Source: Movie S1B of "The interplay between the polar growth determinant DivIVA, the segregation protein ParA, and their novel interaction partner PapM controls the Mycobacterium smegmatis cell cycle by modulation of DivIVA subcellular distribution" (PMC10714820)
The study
The authors study ParA, an ATPase used in chromosome segregation, DivIVA, a protein governing growth at the cell poles, and a protein called PapM (MSMEG_5597). They use gene deletions, overexpression and fluorescent fusions. M. smegmatis is a rod-shaped bacterium that elongates from its poles.

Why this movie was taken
It shows the strain without papM; Movie S1A is the control with papM. Both strains lack the native parA gene and carry egfp-parA instead. Green is EGFP-ParA. The magenta-tinted image is presumably the transmitted-light (DIC) view of the cells; the paper does not explain this colour. Single panel. Live cells were grown in liquid medium in a microfluidic chamber at 37 °C and imaged every 10 min; the printed clock runs from 0 to 290 min. Scale bar 5 µm. No poles or individual cells are labelled.

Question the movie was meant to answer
Where is EGFP-ParA in cells lacking PapM, and how, if at all, does its distribution change as the cells grow and divide?

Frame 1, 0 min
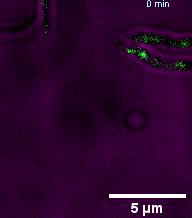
ParA is an ATPase that helps these rod-shaped bacteria separate their chromosome copies. In other work, ATP-bound ParA coats the nucleoid, and ParB bound near the replication origin triggers hydrolysis and releases it, so the origin is drawn toward regions richer in ParA (PMC6007833). Mycobacterial ParA also binds DivIVA, the scaffold that directs wall synthesis at the poles (PMC9298525), which could couple segregation to tip growth. EGFP-ParA is the only ParA in these cells, so the signal reports the working pool. With papM deleted, the movie tests whether ParA can still reach, leave and switch between poles as cells elongate and divide.

At the start, ParA is unevenly distributed and differs from cell to cell. In the lower of two neighbouring rods, ParA begins roughly 0.8 µm behind a faint tip that is partly out of focus, with a brighter cluster about 1 µm further in and another roughly 2.5 µm beyond that, joined by weaker signal. The upper rod holds a broader, dimmer patch set back from its tip and a second patch further in. A third rod, by the chamber structure, shows only faint, scattered signal. The inner patches are probably nucleoid-bound ParA, though DNA is unlabelled. All three rods leave the field, so their far poles, lengths and division stages are unknown.

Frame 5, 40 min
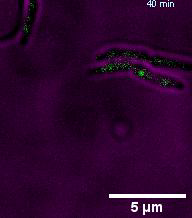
ParA redistributes within the lower rod rather than holding a fixed position, so loss of PapM has not frozen it in place. Its clusters near one end merge into a broad patch about 1 µm long by 20 min. A second cluster then strengthens near mid-cell and becomes a compact bright focus at 30 min, before weakening by 40 min as a fainter patch shows nearer the opposite end. Local reassembly on nucleoids or near replication origins probably underlies this; a change of focus could also alter brightness.

Both ends are now visible, giving a length of about 6.7 µm, and both tips are nearly empty of ParA.

The strong focus borders a pale, bent gap, possibly a division site, though no separation is seen. In other work, M. smegmatis ParA gathers near the septum that will form the new poles (PMC6007833), which would fit a focus placed here. In the upper rod, ParA keeps two diffuse patches either side of a waist. The third rod, moving further into view, also carries ParA behind a dark tip.

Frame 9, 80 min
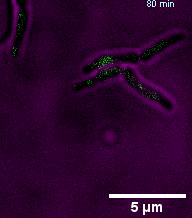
Both rods now behave as sister pairs separating at their septa, and each sister redistributes its own ParA. The upper rod stays nearly straight until 60 min, then is kinked by nearly 30° at its waist by 70 min. In other work, M. smegmatis daughters separate in about 10 ms by mechanical fracture and stay joined at a hinge as a V (PMC4999543), so this sudden kink fits a snap even though the sisters still touch. The lower rod's gap, noted earlier as a possible division site, instead sharpens step by step, from about 140° at 60 min to 115° at 80 min, so its moment of fracture is unresolved.

In the upper rod's far daughter, ParA gathers just beyond the waist at 50–60 min, where the authors place an arrowhead, forms a compact focus at the new pole at 70 min, and by 80 min has spread thinly along mid-cell. The other sister concentrates ParA about 1.2 µm from the waist at 70 min and moves it to a broad patch in its outer half by 80 min. In the lower rod's far daughter, ParA brightens in the outer half, then near the new pole, then fades.

ParA can therefore approach a new pole and leave it within ten minutes without PapM, probably by release and rebinding to DNA. Whether the timing is abnormal requires the control. The outer tips of these pairs remain ParA-poor.

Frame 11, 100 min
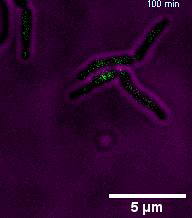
ParA shifts between cell halves independently in each sister, and without PapM the protein still moves toward and away from the new-pole side. In the upper pair, the near sister's broad outer patch weakens as a compact focus forms about 0.8 µm from the new pole at 90 min, then disperses into weak patches by 100 min. Its sister formed a similar focus at 70 min but now holds only faint, spread signal. In the lower pair, one sister loses its outer cluster and concentrates ParA in its new-pole half, while the other gathers it there at 90 min and then spreads it thinly along the cell.

Release and rebinding along nucleoids probably drives this, but ten-minute sampling cannot reveal a period or exclude faster oscillation.

The third rod keeps a small cluster close to its visible tip throughout, so polar ParA is possible without PapM. The upper pair's hinge sharpens between 90 and 100 min, although the sisters still touch.

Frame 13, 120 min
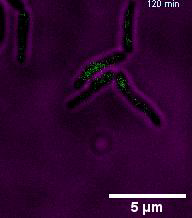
ParA is now repeating its moves between cell halves, so without PapM the protein can still make a return trip. In the upper pair's near sister, which had an outer patch at 80 min and a new-pole focus at 90 min, ParA rebuilds the outer patch by 110 min and by 120 min fills about 1.5 µm of that half, leaving the new-pole side weak. Its sister does something different: a focus reappears beside the new pole at 110 min, 40 min after the earlier one, and mostly disperses by 120 min.

In the lower pair, one sister's bright cluster breaks into diffuse signal but stays mainly in the new-pole half, while the other gathers a focus within 1 µm of its new pole and holds it, dimmer, at 120 min.

The near sister's round trip takes about 30 min, but single shifts fit within one ten-minute interval, probably through repeated release and DNA rebinding. The third rod's tip cluster is barely detectable at 120 min, so its polar ParA may not be permanent. The upper hinge bends further, with the sisters still touching.

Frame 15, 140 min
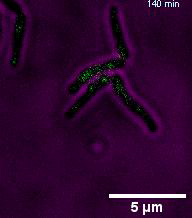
ParA now often occupies both halves of a sister at once, so without PapM its redistribution is not always an all-or-none switch. In the upper pair's near sister, the outer patch tightens by 130 min, then spreads and weakens by 140 min as a small focus forms about 1 µm from the new pole. The other upper sister faintly rebuilds ParA beside the hinge. In the lower pair, one sister resolves its diffuse signal into two small foci in the new-pole half; the other adds a patch just past mid-cell at 130 min, about 2.3 µm from its new pole, that mostly fades by 140 min. These paired patches may mark separate nucleoid regions or duplicated origins, but neither is labelled.

The third rod gathers ParA well behind its dark tip at 130 min, then regains a tip focus at 140 min, supporting reversible polar accumulation.

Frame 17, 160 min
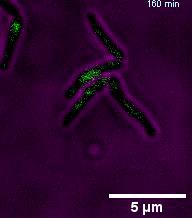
Three cells now shift ParA away from one end, so without PapM the protein still crosses between cell regions. In the upper pair, the near sister's new-pole focus weakens, and its outer patch intensifies at 150 min, then spreads toward mid-cell. The third rod's tip focus fades while a compact cluster grows nearly 3 µm away, beside a bend. That bend may be another snapping septum, making the cluster new-pole-side, but no separation is visible. In the second lower sister, weak signal remains at the new pole as a broad patch builds around mid-cell.

The first lower sister changes less: its two foci loosen and a new patch appears just past mid-cell, but roughly two-thirds of its ParA stays in the new-pole half. ParA here probably dissociates and rebinds a little further along the nucleoid without switching sides.

The other upper sister's hinge-side cluster disperses along the cell. The angle between the upper sisters closes from roughly 110° to 90°, fitting continued rotation about a shared hinge after the initial snap, and they still touch.

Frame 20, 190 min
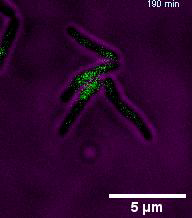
ParA is drawn tighter to the new-pole side of the lower sister lying against the upper pair. The patch that had spread just past mid-cell disappears by 170 min, and by 190 min a bright patch about 1.5 µm long fills the new-pole side, leaving the outer half nearly empty. Release and rebinding to the nucleoid probably drives this. Because that half already held most of the cell's ParA at 160 min, this strengthens an existing bias rather than reversing one. At 180 min its signal merges with that of the touching neighbour, making the boundary uncertain.

That neighbour spreads ParA along its length, then regathers it around mid-cell and outward. Its sister builds a hinge-side patch that fades at 180 min and returns by 190 min, while the other lower sister fades overall. The third rod disperses its bend-side cluster and gathers another about 2 µm away.

The lower sisters together now measure about 9.5 µm, against 6.7 µm at 40 min, so growth continues although their outer tips remain ParA-poor. The upper hinge closes to about 65°.

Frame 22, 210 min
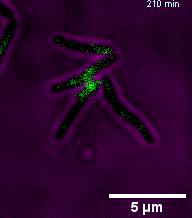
ParA stays committed to the new-pole side of the lower sister touching the upper pair, but its arrangement there keeps changing. The 1.5 µm patch condenses into one intense focus by 200 min, then at 210 min the focus persists about 0.7 µm from the new pole while a weaker patch reappears about 1 µm outward. More than nine-tenths of this cell's ParA now lies in its new-pole half, which has held the larger share since 60 min, so one side can dominate for a long time without PapM while a neighbouring cell switches halves. Local clustering on the nucleoid or near an origin could explain this; contact with the neighbour may add signal to the focus.

That neighbour spreads ParA along its length at 200 min, then depletes its hinge side, leaving mid-cell and outer patches. Its sister strengthens its hinge-side patch by 210 min, and the other lower sister stays dim. The third rod is drifting out of view, so its redistribution is unclear.

The upper hinge closes to about 45°, mostly after 200 min, with the sisters still touching.

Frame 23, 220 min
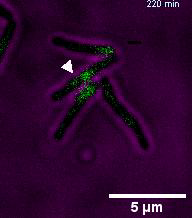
ParA in the lower sister touching the upper pair spreads out again without leaving the new-pole side. Its intense focus loses its peak and joins the weaker patch outward of it into one dimmer zone roughly 1.3 µm long, while the outer half stays nearly empty. ParA probably disperses locally across the nucleoid here, and the pool has not crossed the cell: close to nine-tenths of it remains in the new-pole half without PapM.

The touching upper sister, marked by the authors' arrowhead, does the reverse: its mid-cell ParA tightens about 2.2 µm from the hinge, close to the middle of this 4.7 µm cell, and its outer patch weakens. In other work, ParA gathers near mid-cell before division (PMC6007833), so this may be a pre-division cluster. A narrow gap now separates these two cells' signals, so each does hold its own patch, although contact may have exaggerated the earlier focus.

The other upper sister's hinge-side ParA becomes slightly more compact, while the second lower sister stays dim. The upper hinge stops closing, at about 45°, as the touching sister straightens.

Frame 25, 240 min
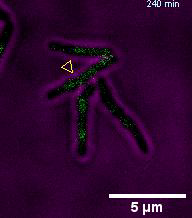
ParA in the lower sister touching the upper pair finally breaks its new-pole bias, which had lasted since at least 60 min, so loss of PapM does not trap it there. The broad zone first condenses into a bright focus about 1.1 µm from the new pole at 230 min. By 240 min that focus dims, and a second patch of similar strength appears about 1 µm short of the outer tip, leaving the two halves equal. Some ParA probably releases and rebinds on DNA further along; the two patches could mark segregating nucleoid regions, though DNA is unlabelled.

The upper sister touching it spreads ParA in both directions: its mid-cell patch breaks up by 230 min, with an outer patch and more hinge-side signal, then becomes almost continuous along the cell. The authors' arrowhead changes from filled to open at this dispersal, probably marking loss of the focus. Across the hinge, ParA extends outward toward mid-cell.

The lower sisters are now visibly apart: a continuous pale gap runs between their new poles by 240 min. The first swings toward its dim partner and bends about 1 µm from its new pole, probably under mechanical force, although a septum there cannot be excluded.

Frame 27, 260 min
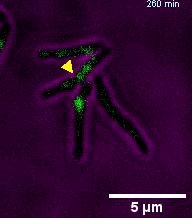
The lower sister touching the upper pair pulls its ParA back to the new-pole side, so the break in bias I described at 240 min was only a brief excursion. Its new-pole-side patch strengthens at 250 min while the outer patch becomes weak and diffuse. By 260 min, most signal sits in one intense focus about 1.5 µm from the new pole. ParA probably released from the outer DNA and rebound there; movement of the focal plane could exaggerate the brightness.

In the touching upper sister, ParA vacates the hinge end and regathers near mid-cell as two adjoining clusters, about 2 and 2.6 µm from the hinge, with a weaker patch further out. The authors' arrowhead is filled again, so clustering is reversible without PapM. The cell also bends near these clusters, perhaps from contact or an emerging septum.

Across the hinge, ParA spreads into several patches and now reaches almost to the outer tip, so that old pole is no longer consistently ParA-poor.

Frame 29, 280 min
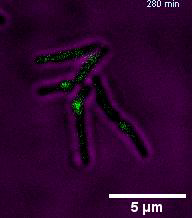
The upper sister touching the lower pair now sorts its ParA unevenly across a sharpening kink, probably its own division site. Its two mid-cell clusters disperse into nearly continuous signal by 270 min. By 280 min, a compact focus sits about 0.6 µm beyond the kink, the outer tip is dark and the hinge side keeps diffuse signal. This resembles the new-pole foci seen as the earlier sisters snapped apart, and favours the emerging septum over the contact bend I considered at 260 min, though separation is not visible.

The neighbouring lower sister keeps its bright focus about 1.4 µm from its new pole, while weak outer signal at 270 min does not last. Its dim partner gathers a focus just beyond a narrowed bend within ten minutes. Its ParA had probably been dispersed rather than absent, although refocusing could contribute.

Across the upper hinge, ParA spreads almost continuously to the outer tip. Without PapM, neighbouring cells thus cluster and disperse ParA out of step.

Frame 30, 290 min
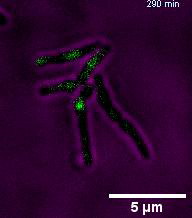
ParA regroups separately on either side of the kink in the upper sister touching the lower pair. The focus beyond the kink loosens into a patch about 1 µm long, while the diffuse hinge-side signal tightens about 1.4 µm from the hinge, midway along that segment. Each future daughter may now be organising its own nucleoid-bound pool, which would fit an emerging septum, but the cells remain joined.

Across the hinge, nearly continuous ParA resolves into a mid-cell cluster and a second one at the outer tip, about 2.1 µm apart, so this old pole can gather ParA without PapM. Segregating origins or polar scaffolding could explain the pair; neither is labelled.

The first lower sister keeps its focus about 1.4 µm from its new pole, while its dim partner loses its focus within ten minutes and shows weak signal across the narrowed bend. ParA thus remains mobile without PapM, but only the control can show whether its timing or placement is altered.

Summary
ParA is a mobile ATPase that helps separate chromosome copies. In other work, ParB makes it release DNA (PMC6007833) and ParA binds the polar scaffold DivIVA (PMC9298525). None of these partners is labelled here, so nucleoid release and rebinding is a likely mechanism, not one observed.

At 0 min ParA forms uneven patches that soon shift. The upper rod kinks suddenly at 60–70 min, as in mycobacterial snapping, which leaves daughters hinged (PMC4999543); these sisters then rotate but still touch at 290 min. The lower pair bends gradually and its new poles are visibly apart by 240 min. From 70 to 160 min the upper near sister moves ParA between halves, sometimes within ten minutes. The lower sister touching it keeps most ParA in its new-pole half from 60 to 230 min, is evenly two-patched at 240 min, then holds one focus from 260 to 290 min. The lower pair grows from about 6.7 µm at 40 min to 9.5 µm at 190 min. By 280–290 min an upper sister has ParA patches on both sides of a new kink.

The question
Without PapM, EGFP-ParA occupies changing patches, mostly away from the extreme tips, at mid-cell or within either half. It moves between halves, disperses and regathers: see 70–110 min in the upper pair's near sister, and 240–260 min in the lower sister touching it. Poles are not excluded, because the third rod's tip focus returns at 140 min and an upper sister's outer tip holds a cluster at 290 min. In the control movie, ParA also shifts between halves within ten to thirty minutes (70–140 min), so mobility does not depend on PapM. One control cell then keeps a single mid-cell focus from 170 to 230 min. Here, the upper near sister's mid-cell cluster, present from 180 to 220 min, breaks up at 230–250 min, reforms at 260 min and disperses again by 270 min. PapM may therefore help hold mid-cell ParA together, but this compares single cells, with ten-minute sampling, possible focus drift and no DNA label.

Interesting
First, sisters differ in length and ParA. In the lower pair the longer sister (3.8 against 3.3 µm at 60 min) starts with more ParA signal, as published for larger M. smegmatis sisters (PMC6007833), but from 150 min it is the dimmer one, while still growing to 6.4 against 5.3 µm by 290 min. Growth thus need not follow current ParA brightness. I am fairly sure of the lengths, less of the brightness because of focus and contact with a neighbour. Z-stacks with total-fluorescence measurements across lineages would test it.

Second, one lower sister's focus lies at about 27% of its length from the new pole, at 260–290 min, whereas the control's lasting focus is near mid-cell. It could mark a displaced origin or a failed transfer; the position is clear, its cause is a guess. Labelling ParB and DNA at one-minute intervals, in both strains, would test it.

Third, ParA separates around the kink at 280–290 min before any visible separation, and the dim sister makes a brief focus beyond its narrowed bend at 280 min. ParA pools may partition before wall fracture. Confidence is low to moderate, because contact could bend these cells. A septal membrane or FtsZ marker, with photobleaching across the kink, would test it.

